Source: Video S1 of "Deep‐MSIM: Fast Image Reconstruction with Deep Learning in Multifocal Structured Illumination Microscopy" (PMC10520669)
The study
The authors train a neural network (Deep-MSIM) on simulated data to turn raw MSIM images into a super-resolution image, and compare it with the conventional MSIM calculation on simulated data, cells and living zebrafish.

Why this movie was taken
It is a live-animal test. A living zebrafish of the line Tg(Xla.Eef1a1:mlsEGFP), in which EGFP marks mitochondria (green), was anaesthetised, mounted in agarose and imaged on a custom two-photon MSIM system. Three panels show the same field: left, wide-field (sum of 1600 raw frames per time point); middle, conventional MSIM; right, Deep-MSIM. There are 25 time points; the printed clock runs from 00:01 to 00:25 min, apparently one per minute, and the file repeats frames between them. Scale bars 5 µm. The tissue and exact depth are not stated for this movie.

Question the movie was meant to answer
What do the mitochondria look like and do over time in the living fish, and how do the three versions of the image compare?

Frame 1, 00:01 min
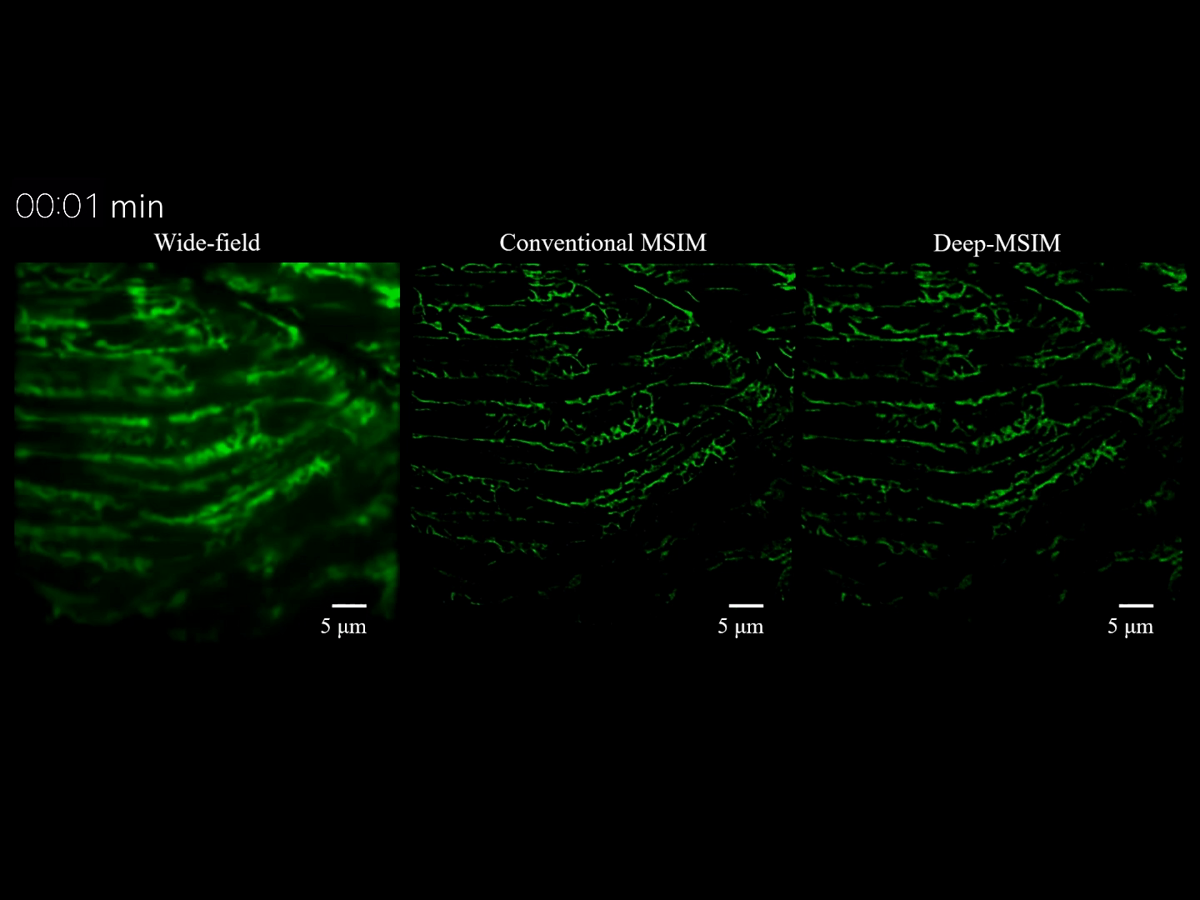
Mitochondria in a living zebrafish supply ATP to cells that appear, from their layout, to be skeletal muscle fibres, although the tissue is not stated. The Eef1a1 promoter drives expression broadly, and a targeting sequence carries EGFP through the mitochondrial import machinery into the matrix. The signal therefore maps where mitochondria lie and how they are shaped, but does not measure ATP output or membrane potential.

Most mitochondria form long files running side by side, with dark lanes a few micrometres wide that are probably packed with unlabelled myofibrils. Short side branches give some files a ladder-like look, as in other striated muscle, where mitochondria extend beside the sarcomeres close to ATP use and calcium release. The files bend together and many stop near an oblique dark gap, perhaps a myoseptum where fibres anchor. Mitochondria also skirt an oval clear space roughly 10 µm long, possibly a nucleus.

The network starts largely elongated and locally branched, without widespread rounding into fragments. Wide-field merges neighbouring mitochondria with out-of-focus haze, whereas both MSIM versions separate them into similar thin threads. Repeated imaging will test whether these mitochondria move, fuse, divide or hold their places; one frame cannot tell.

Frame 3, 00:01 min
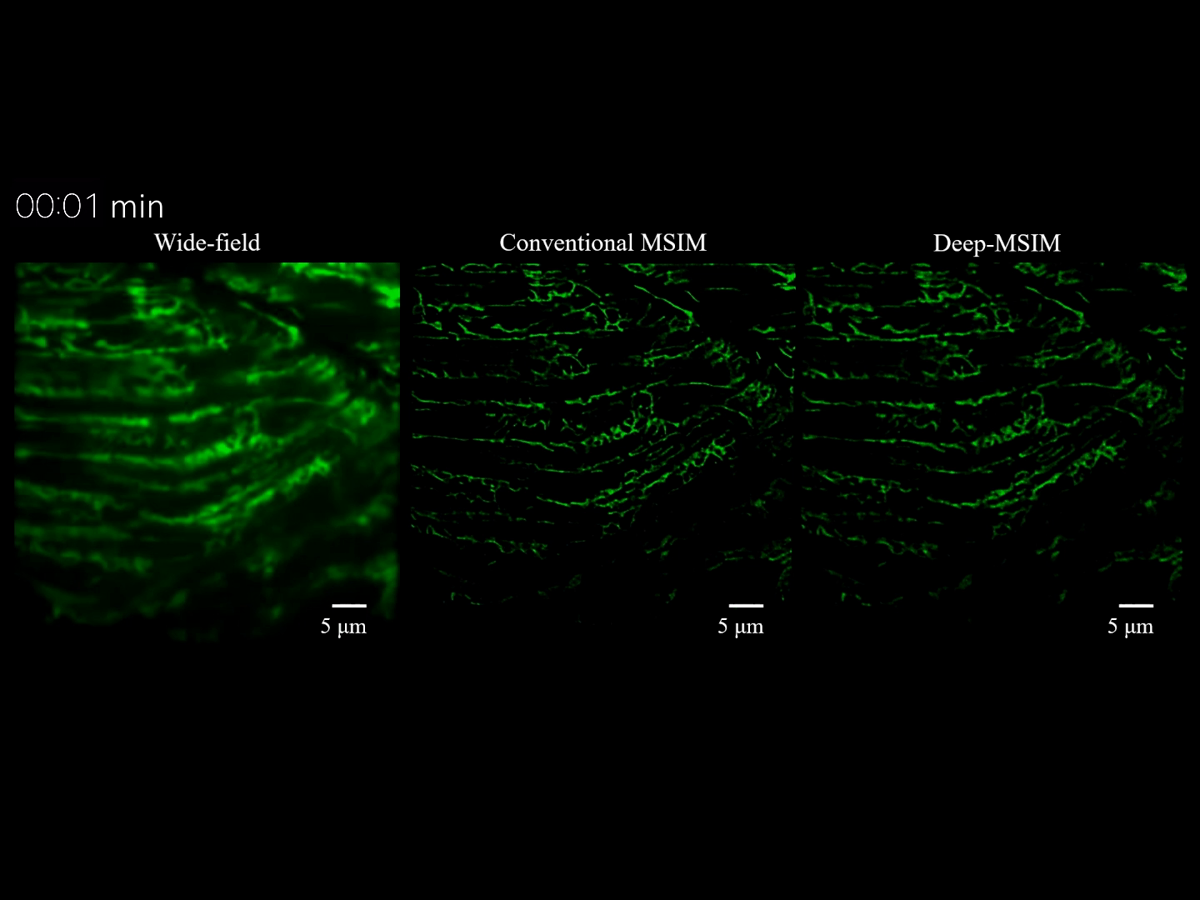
The mitochondria show no change here, and none should be expected. The clock still reads 00:01 min, so this is almost certainly the same acquisition repeated in the file. Every file, side branch and gap sits where it was, including the break in the long mitochondrial row near mid-field and the ladder-like cluster beside it, but this match is not evidence that the network is stable. In other cells, mitochondria can divide or fuse within seconds to minutes, and in striated muscle they tend to be held more firmly between myofibrils. Telling these behaviours apart in this fish needs the next clock reading, when the broken row and the branched clusters will be useful places to look for joining, splitting or sliding.

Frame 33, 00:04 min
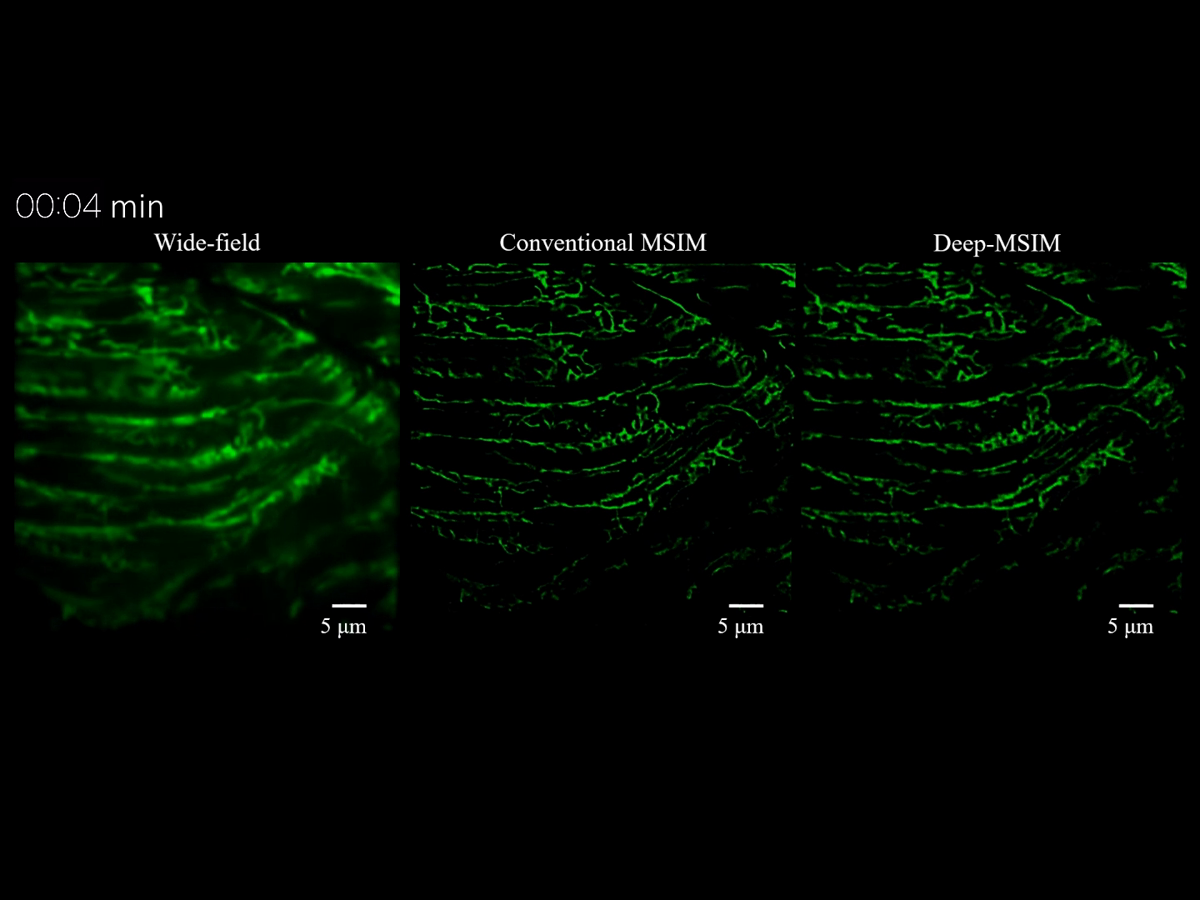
The mitochondria keep their lanes while the whole tissue creeps about 1 µm toward the oblique gap. Rows on the near side, beside the gap and beyond it all shift by similar amounts over the three new acquisitions, in steps that shrink from about 0.4 to 0.25 µm, so the tissue carries the organelles, perhaps as it settles against the agarose. Relative to their fibres they stay put, with no wave of rounding or fragmentation. In mouse muscle, too, mitochondria packed between myofilaments show no detectable travel (PMC3962456).

The local changes are gradual. The break in the long mid-field row narrows and looks nearly bridged by 00:04, which could be a mitochondrion extending or two ends meeting. Apposition is not fusion, though, because one matrix label cannot show contents mixing. Meanwhile the bright end of the filament bordering the oblique gap changes shape, a curved filament near the gap becomes clearer, and faint threads emerge in the lower fibres in both MSIM versions. A tissue that creeps sideways probably shifts in depth as well, bringing neighbouring mitochondria into the optical section, so the bridged break may be partly that.

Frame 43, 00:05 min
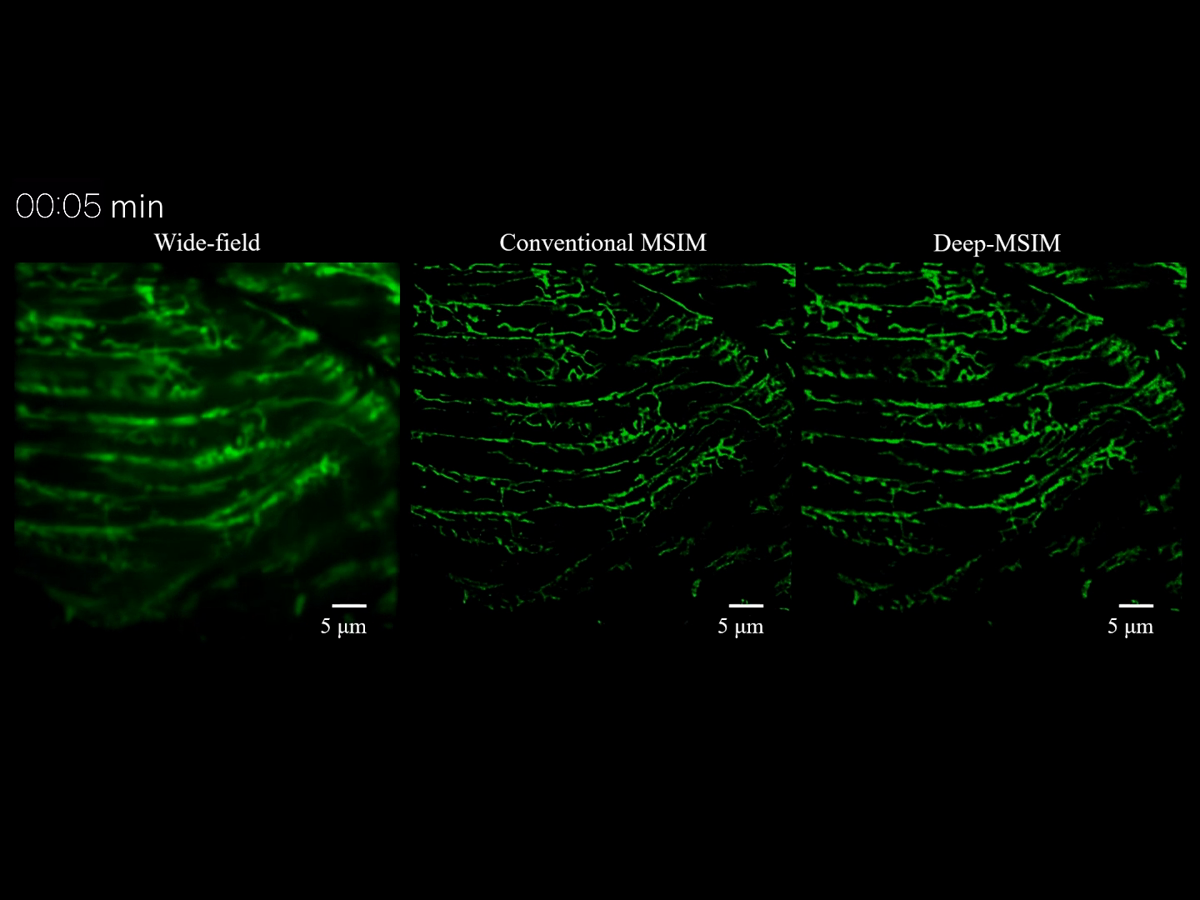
The mitochondria keep their overall arrangement for another minute, riding a further shared creep of about 0.25 µm toward the oblique gap, while a few short stretches change locally. The clearest is beside the arched filament above the ladder-like cluster, where the long row's gap-side segment seems to reach closer to the arch. Once the shared creep is allowed for, the segment itself has not advanced: a faint beaded stretch already lay between it and the arch, and that stretch now fills in. A mitochondrion swelling into a thin connection could do this, but a filament coming better into focus is simpler, and contact would not prove that matrices have joined. Further up, a compact bright spot has given way to a clearer loop, perhaps because a mitochondrion that pointed along the depth axis now lies more in the plane.

Small breaks remain in the row, so the earlier hint of bridging was not a lasting join. The mitochondria look brighter and fuller in both MSIM versions but not in wide-field, so this probably reflects reconstruction or display scaling rather than swelling or newly imported EGFP.

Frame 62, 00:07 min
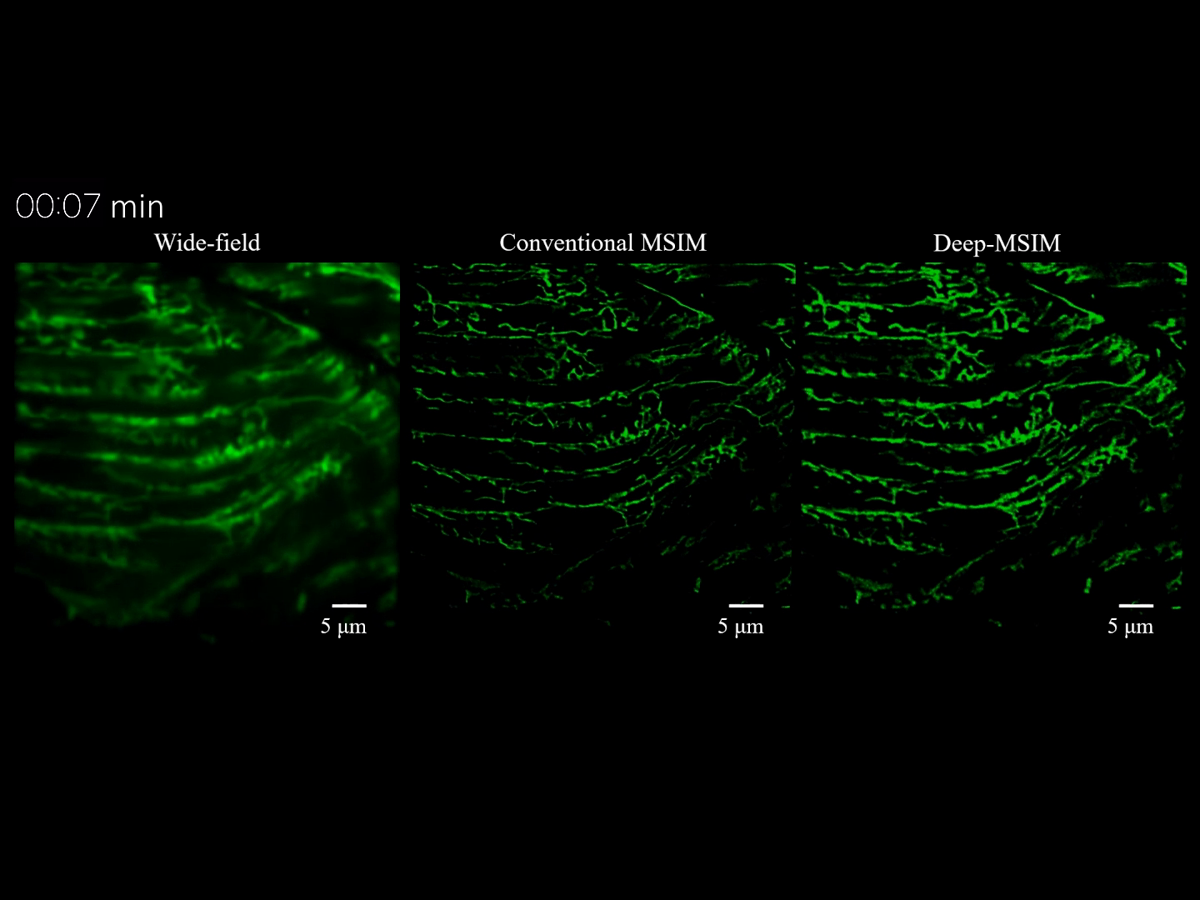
The mitochondria keep their lanes, and many short stretches look different in the single new acquisition that arrives at 00:06 and is still on view as the clock reaches 00:07. Because the fish is sampled about once a minute, any change during that minute appears at once, so the shared timing says nothing about whether the tissue moved or individual mitochondria remodelled. The rows again shift together by about 0.2 µm, so continuing slow tissue movement, probably with some change in depth, remains the simpler cause.

The long mid-field row closes most of its break, the arched filament becomes a rounder loop with a beaded limb and draws clear of the row above it, and a lower row gains a clear fork. The curved filament near the oblique gap fades, while the straight one bordering that gap strengthens. Local remodelling could contribute, but none of these changes proves that mitochondria joined or branched.

Mitochondria look thicker in Deep-MSIM yet dimmer in conventional MSIM, so this contrast reflects reconstruction or scaling and does not show swelling. Nothing indicates network-wide fragmentation.

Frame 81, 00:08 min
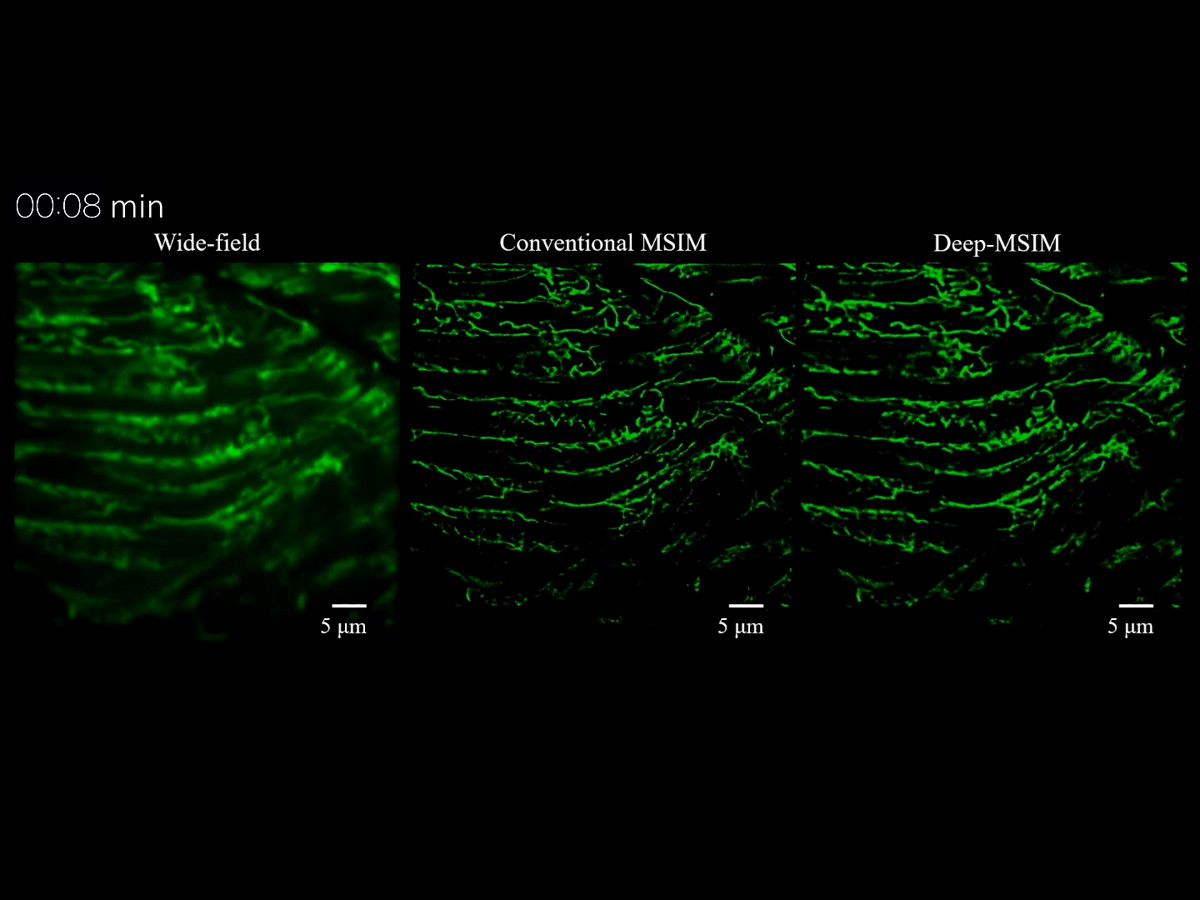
The mitochondria still keep their long lanes, while the tissue goes on creeping by about 0.3 µm over two new acquisitions and probably shifts in depth, bringing new parts of the same network into the optical section. Around the ladder-like cluster, the arched mitochondrion widens into an open hook with short, stacked rungs beneath it, and the row to its left shows more transverse stubs. Near the oblique gap, a thin side branch now seems to reach the straight filament, and the dense cluster lower down resolves into a small mesh.

Each change is gradual from one acquisition to the next, and the creep now carries the tissue slightly across the fibres as well as along them. Slow drift through a three-dimensional lattice of lengthwise and crosswise mitochondria explains this more simply than many separate fusions and divisions, although a local extension could be hidden among them.

Conventional MSIM brightens again without matching mitochondrial swelling, supporting the view that its earlier dimming was scaling.

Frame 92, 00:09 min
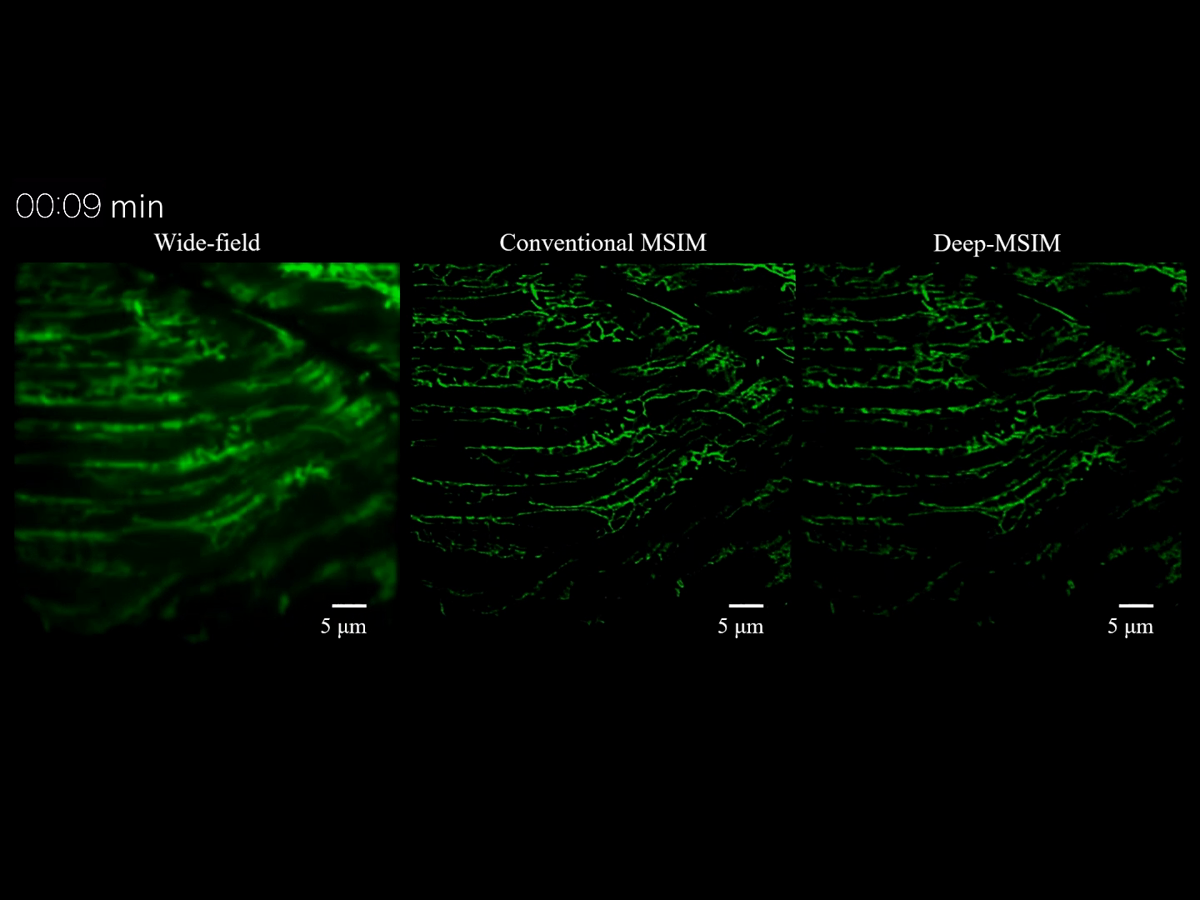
The whole tissue has lurched, carrying its mitochondria about 3 µm, probably through a body movement or slippage in the agarose. It moves 2 to 3 µm along the fibres away from the oblique gap, against the slow creep of the preceding minutes, and 1 to 2 µm across them. The straight filament beside the gap, the ladder-like cluster, the lower fibres and the mitochondria beyond the gap all take part. Mitochondria transported individually would not travel so coherently. The lower fibres shift less across the field than those near the gap, so the tissue also deformed slightly. A brief contraction is possible: in zebrafish larvae, the common anaesthetic tricaine at usual doses silences nerves but leaves muscle able to contract (PMC4121177). No sarcomere shortening can be measured here.

The optical section also seems to have changed depth. The hooked mitochondrion gives way to stacked short pieces, the lower row ends in a finer branching web, and more bright mitochondria appear beyond the gap. These replacements therefore cannot be counted as fission or growth.

The long lanes survive without widespread rounding. Deep-MSIM dims as a bright patch enters the wide-field view, so display scaling, rather than EGFP loss, probably explains the fainter threads.

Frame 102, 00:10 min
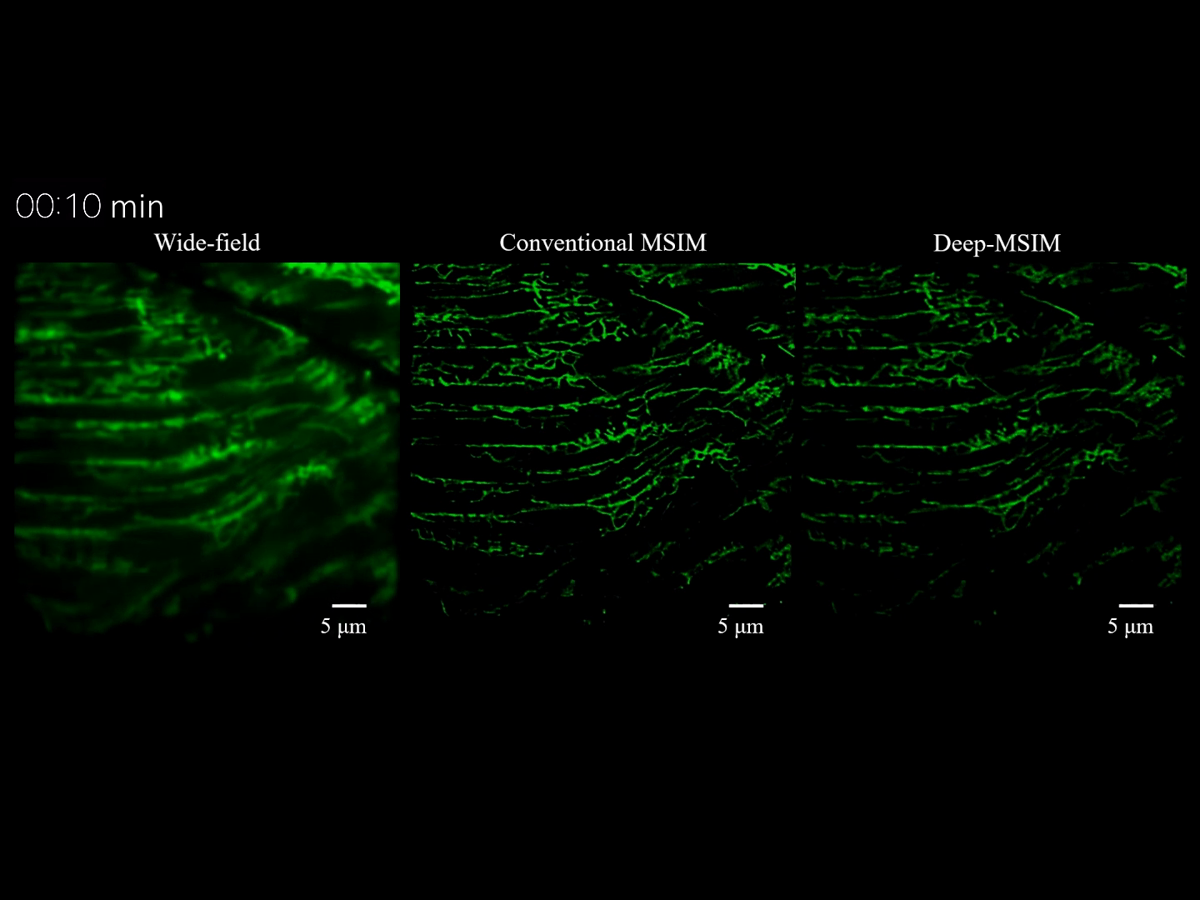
The mitochondria ride with the tissue again, in a smaller shift than the last one. The straight filament, the stacked pieces beneath the row and the cluster nearest the oblique gap move together by about half a micrometre, back toward the gap. That is the direction of the slow creep before the lurch but faster than its last few minutes, as partial elastic recoil would be, although continued slippage in the agarose would look similar.

The optical section probably tilted or changed depth too. The long mid-field row now runs almost unbroken toward the gap, the stacked pieces become thinner, the lower web shows a clearer loop, and diagonal threads emerge in the lower fibres near the gap. The row may include a real end-to-end contact, but its appearance alongside these other changes makes new fusion hard to claim.

The parallel lanes survive this second displacement, supporting firm mechanical coupling of mitochondria to their fibres, with no sign of stress-induced fragmentation.

